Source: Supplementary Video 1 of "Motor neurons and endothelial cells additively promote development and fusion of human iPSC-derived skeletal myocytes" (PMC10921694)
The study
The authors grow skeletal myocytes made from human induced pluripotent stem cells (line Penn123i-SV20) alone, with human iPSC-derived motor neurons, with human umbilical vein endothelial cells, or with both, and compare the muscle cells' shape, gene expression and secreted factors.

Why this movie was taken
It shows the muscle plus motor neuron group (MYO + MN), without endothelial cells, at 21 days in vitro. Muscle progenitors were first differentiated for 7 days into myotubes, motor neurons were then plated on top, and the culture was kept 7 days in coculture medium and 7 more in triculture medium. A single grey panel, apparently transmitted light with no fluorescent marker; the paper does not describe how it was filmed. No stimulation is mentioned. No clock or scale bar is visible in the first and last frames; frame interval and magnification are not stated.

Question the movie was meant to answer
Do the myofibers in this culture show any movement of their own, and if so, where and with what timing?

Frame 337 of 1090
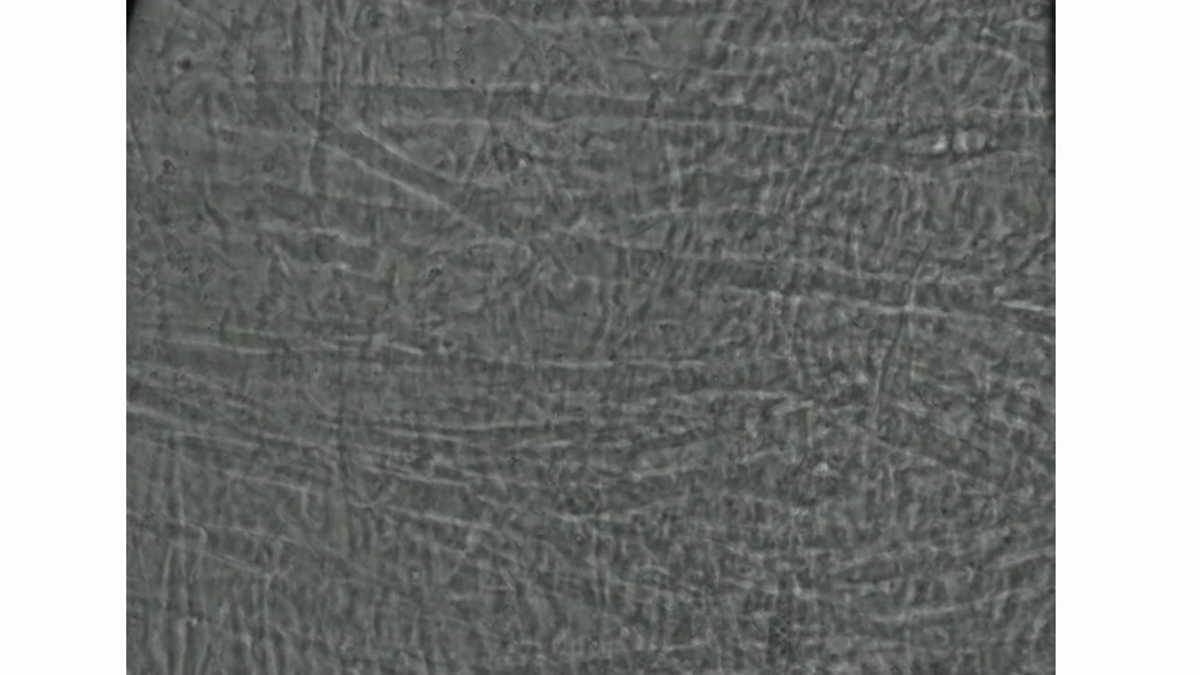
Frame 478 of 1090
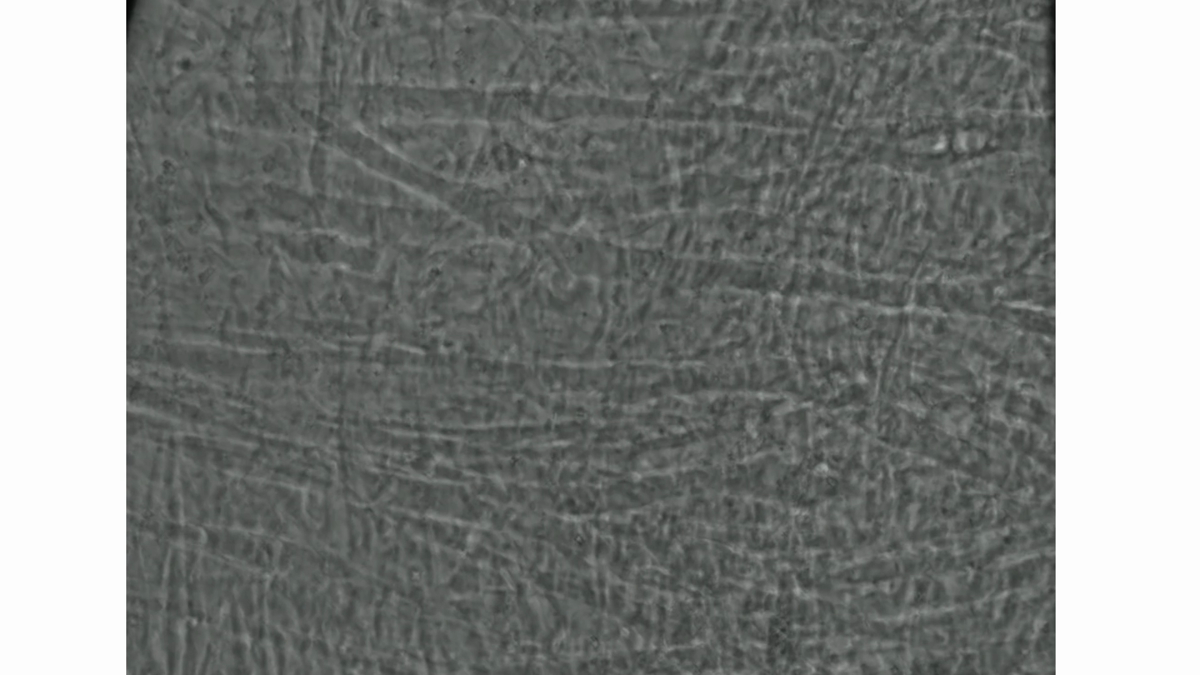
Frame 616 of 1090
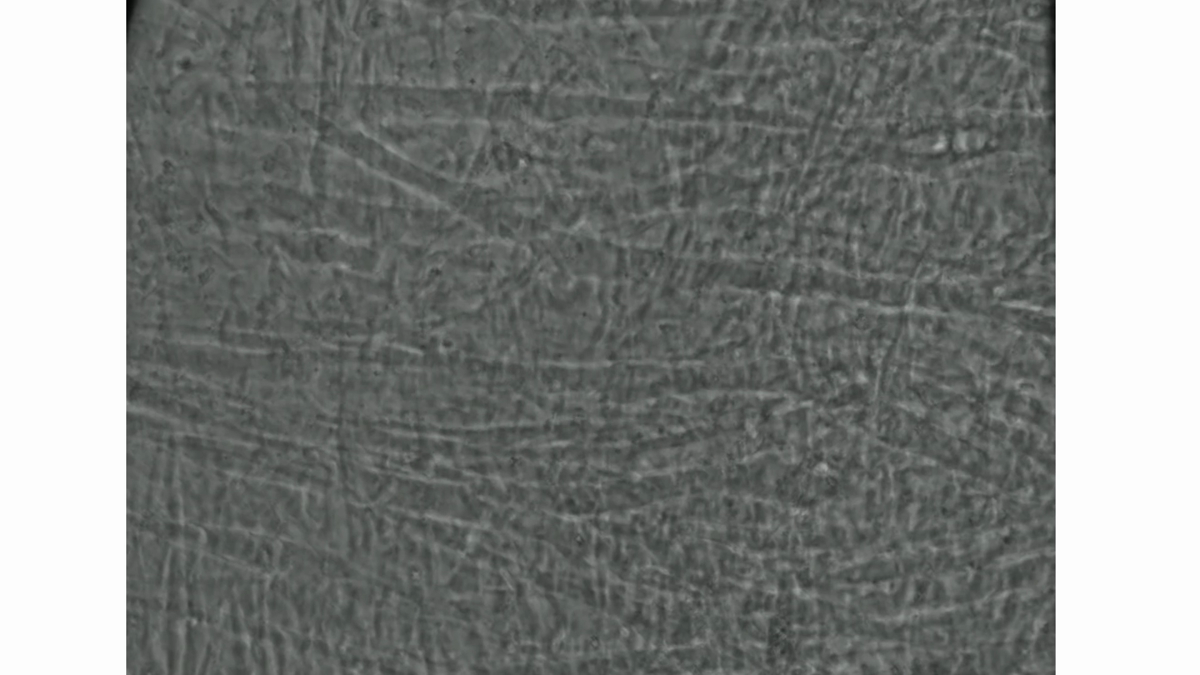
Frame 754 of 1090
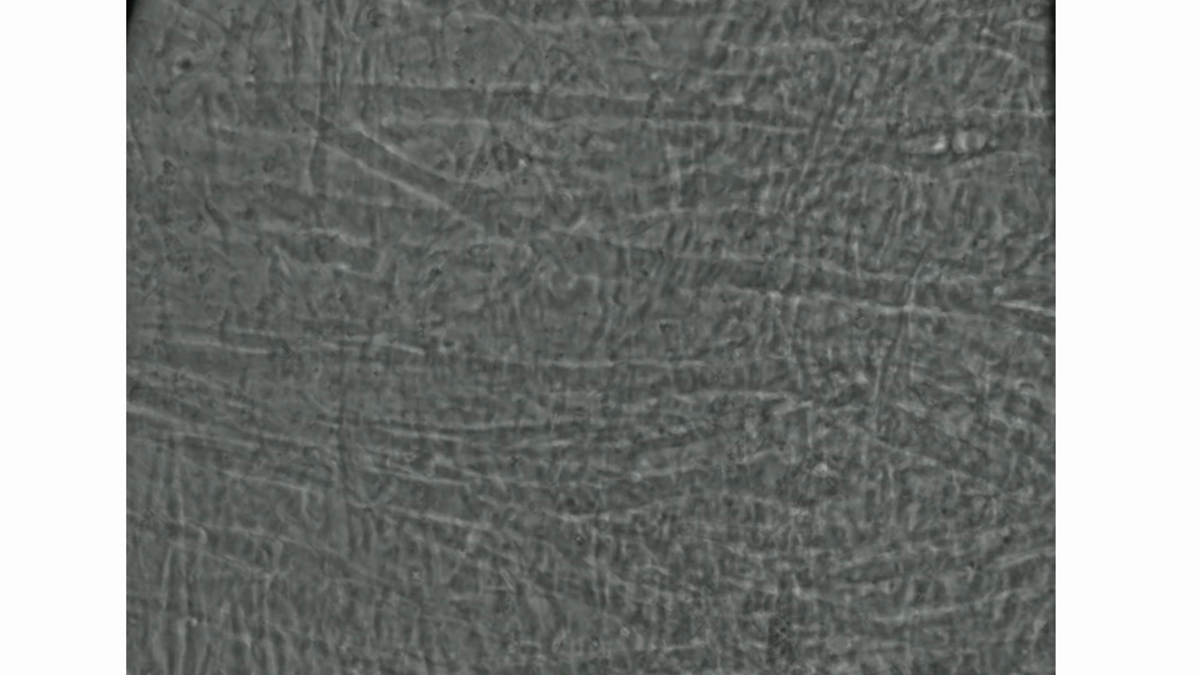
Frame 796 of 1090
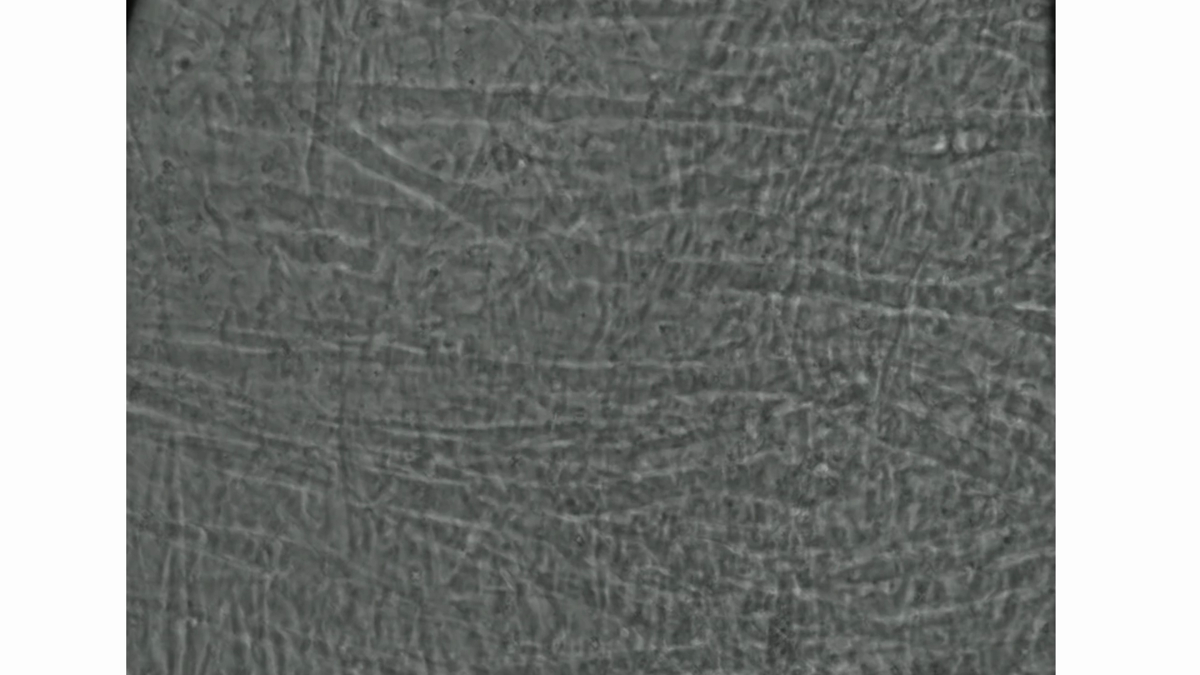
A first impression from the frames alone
The arc may be loosely locked to the cable with skipped beats, against the notes' reading of no consistent delay. I re-measured each arc onset in the notes against the last cable onset. From about frame 282 on, all 17 arc shortenings fall roughly 0 to 20 frames after a cable onset, within a cable cycle of about 35 frames. From about 309 the arc never shortens twice in one cable cycle and never skips two cable beats in a row; it answers one to three beats and then skips one. In some groups the delay grows before the skip (about 0, 0, 11, skip at 449-551; 0, 8, skip at 691-761). The long arc gaps, mostly 46-58 frames, are shorter than two cable periods. Intermittent conduction block of the Wenckebach type in excitable tissue gives a similar pattern. A common pacemaker or axon reaching the arc less reliably, or mechanical facilitation, could produce it. Near-zero delays make direct conduction from the cable less likely than a shared source. Two independent rhythms of about 35 and 46 frames would also produce skips, but should spread delays over the whole cycle. The lock is absent at about 163-227, where the arc runs ahead. The window was chosen after looking, onsets are uncertain by 6-8 frames, and the 749 delay is unsafe because it follows a repeated picture.

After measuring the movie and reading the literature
Two muscle bundles twitch without demonstrated locking
In this movie two neighbouring bundles of lab-grown human muscle twitch at different rates, and the apparent "one follows the other and skips beats" pattern is not distinguishable from what two unrelated rhythms of these speeds would give by chance.

When stem-cell-derived muscle is grown with motor neurons, does one twitching bundle drive its neighbour? The first reader proposed a loose lock: the arc answers the cable's beat, then skips, as in a failing conduction path. The decisive experiments (calcium imaging, blockers, a cut between bundles, a faster recording) cannot be run on this file, so causes stay untested.

The two bundles are real. The screen recording refreshes about every seven frames, so I tracked displacement on its 147 distinct pictures. Both arc ends move inward together, a true shortening; the cable moves separately and a far corner stays still. I count 23 arc beats, about every 46 frames, and 30 cable beats, about every 35.

In the reader's window 14 of 17 arc beats, not all 17, begin within 20 frames of a cable beat. About 80% of pictures lie in that part of the cycle anyway, and shuffling the arc's intervals gives 73% (p 0.28). Arc phases are not significantly clustered, in the window (p 0.31-0.42), in the whole movie (p about 0.5-0.7), or under 12 onset settings (p 0.06-0.40). The phase test finds planted skipping locks in 82-87% of trials over the whole movie but only about two thirds in the window, so weak or brief locking stays open.

Some measurements lean the other way. Allowing a short lead, 16 of 17 beats look locked (p 0.04), but the result stays near 0.05 in only four of 12 onset settings. Locking at 3:4 or 4:5 touches p 0.04-0.05 under one onset rule and not the other. All were chosen or read among many tests.

The skips add little. A slower rhythm must miss about one in four beats of the faster one. Wenckebach-type block predicts growing delay before a miss; here the delay before a skip is slightly shorter, not longer. That is also less growth than shuffled clocks give, a departure I cannot explain.

In Video 2, 13 slow beats show no preferred phase on the fast beat (p 0.81), although a planted lock would be found in 98% of trials.

The paper reports twitching with neurons and none without; none of its seven figures plots timing. The nearest opened paper shows cultured mouse myotubes spiking somewhat randomly before synchronising (PMC6190753), so separate rhythms are ordinary. Seen: two bundles with different rates. Inferred: separate pacing. Untested: whether nerve or muscle membrane sets either rhythm.

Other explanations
1. Weak or intermittent locking, for example a shared axon or pacemaker with unreliable response: about 0.15. For: the nominal results near p 0.045 and tight last delays. Against: phase clustering not significant under any of 12 onset settings, results depend on the onset rule, no repeat in Video 2. Shared axon itself is untested.

2. Wenckebach-type block from the cable: about 0.01. Against: delay does not grow before skips and the difference has the wrong sign (p 0.018 one-sided, uncorrected), and several arc onsets coincide with cable onsets within one picture.

3. Mechanical facilitation: about 0.03. For: the raw traces are mixed (r 0.38), so tugging is real and could pull apparent onsets together. Against: unmixed r 0.02 and cable interval little affected by arc beats. Unmixing forces low correlation, so this is weak evidence.

4. Recording artefact: about 0.01 for the motion itself. But pictures held for up to 18 frames (723-741) create exact zero delays and timing blur of about a fifth of a cycle, which weakens every timing claim, including mine.

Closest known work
Nearest: PMC6190753 (opened by passages). Mouse myotubes without nerve spike somewhat randomly relative to one another at 19 days and synchronise by 31 days, and not every electrode joins every spike. Same: neighbouring units in one culture without fixed timing. Differs: species, no neurons, electrical recording.
PMC5095645 (opened by passages): rat myotubes; bursts coincide in most cultures, with electrical coupling and propagation failure discussed, and earlier reports of independent myotubes cited.
PMC7599749 (opened by passages): human myotubes with rat spinal explants contract individually by day 3 and as a synchronised network by day 7.
PMC4672046 (searched inside for timing words, no match).
PMC8178324, PMC3973360 (search results only): analogies.
Left as new: only the descriptive rates of two bundles in one movie. No paper on skipping between myotube bundles was found in the searches, but no skipping lock was demonstrated here either.

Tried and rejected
Raw pixel ICA mixed the two sets, replaced by flow traces. Onsets by first step and largest step, in file frames and picture counts; 12 further threshold settings. Nulls: shuffled intervals, independent Gaussian clock, circular shift. Scan over runs of at least 7 events: obs 1.6-1.7, null mean 3.3-3.5, p 0.94, but its power is only 54-64% for a whole-movie lock and 11-15% for a lock from 282. Whole-movie R is blind to a lock planted only from 282 (2-5%), hence the separate window test. The within-20 fraction finds a planted 0-20 lock in only 29% and the lenient lead/lag count in 0-2%. Locking at 1:1, 2:3, 3:4, 4:5, 1:2; power for these ratios was not tested. Arc intervals show no serial dependence (lag-1 r -0.12). First movie 2 attempt failed on array size, rerun.

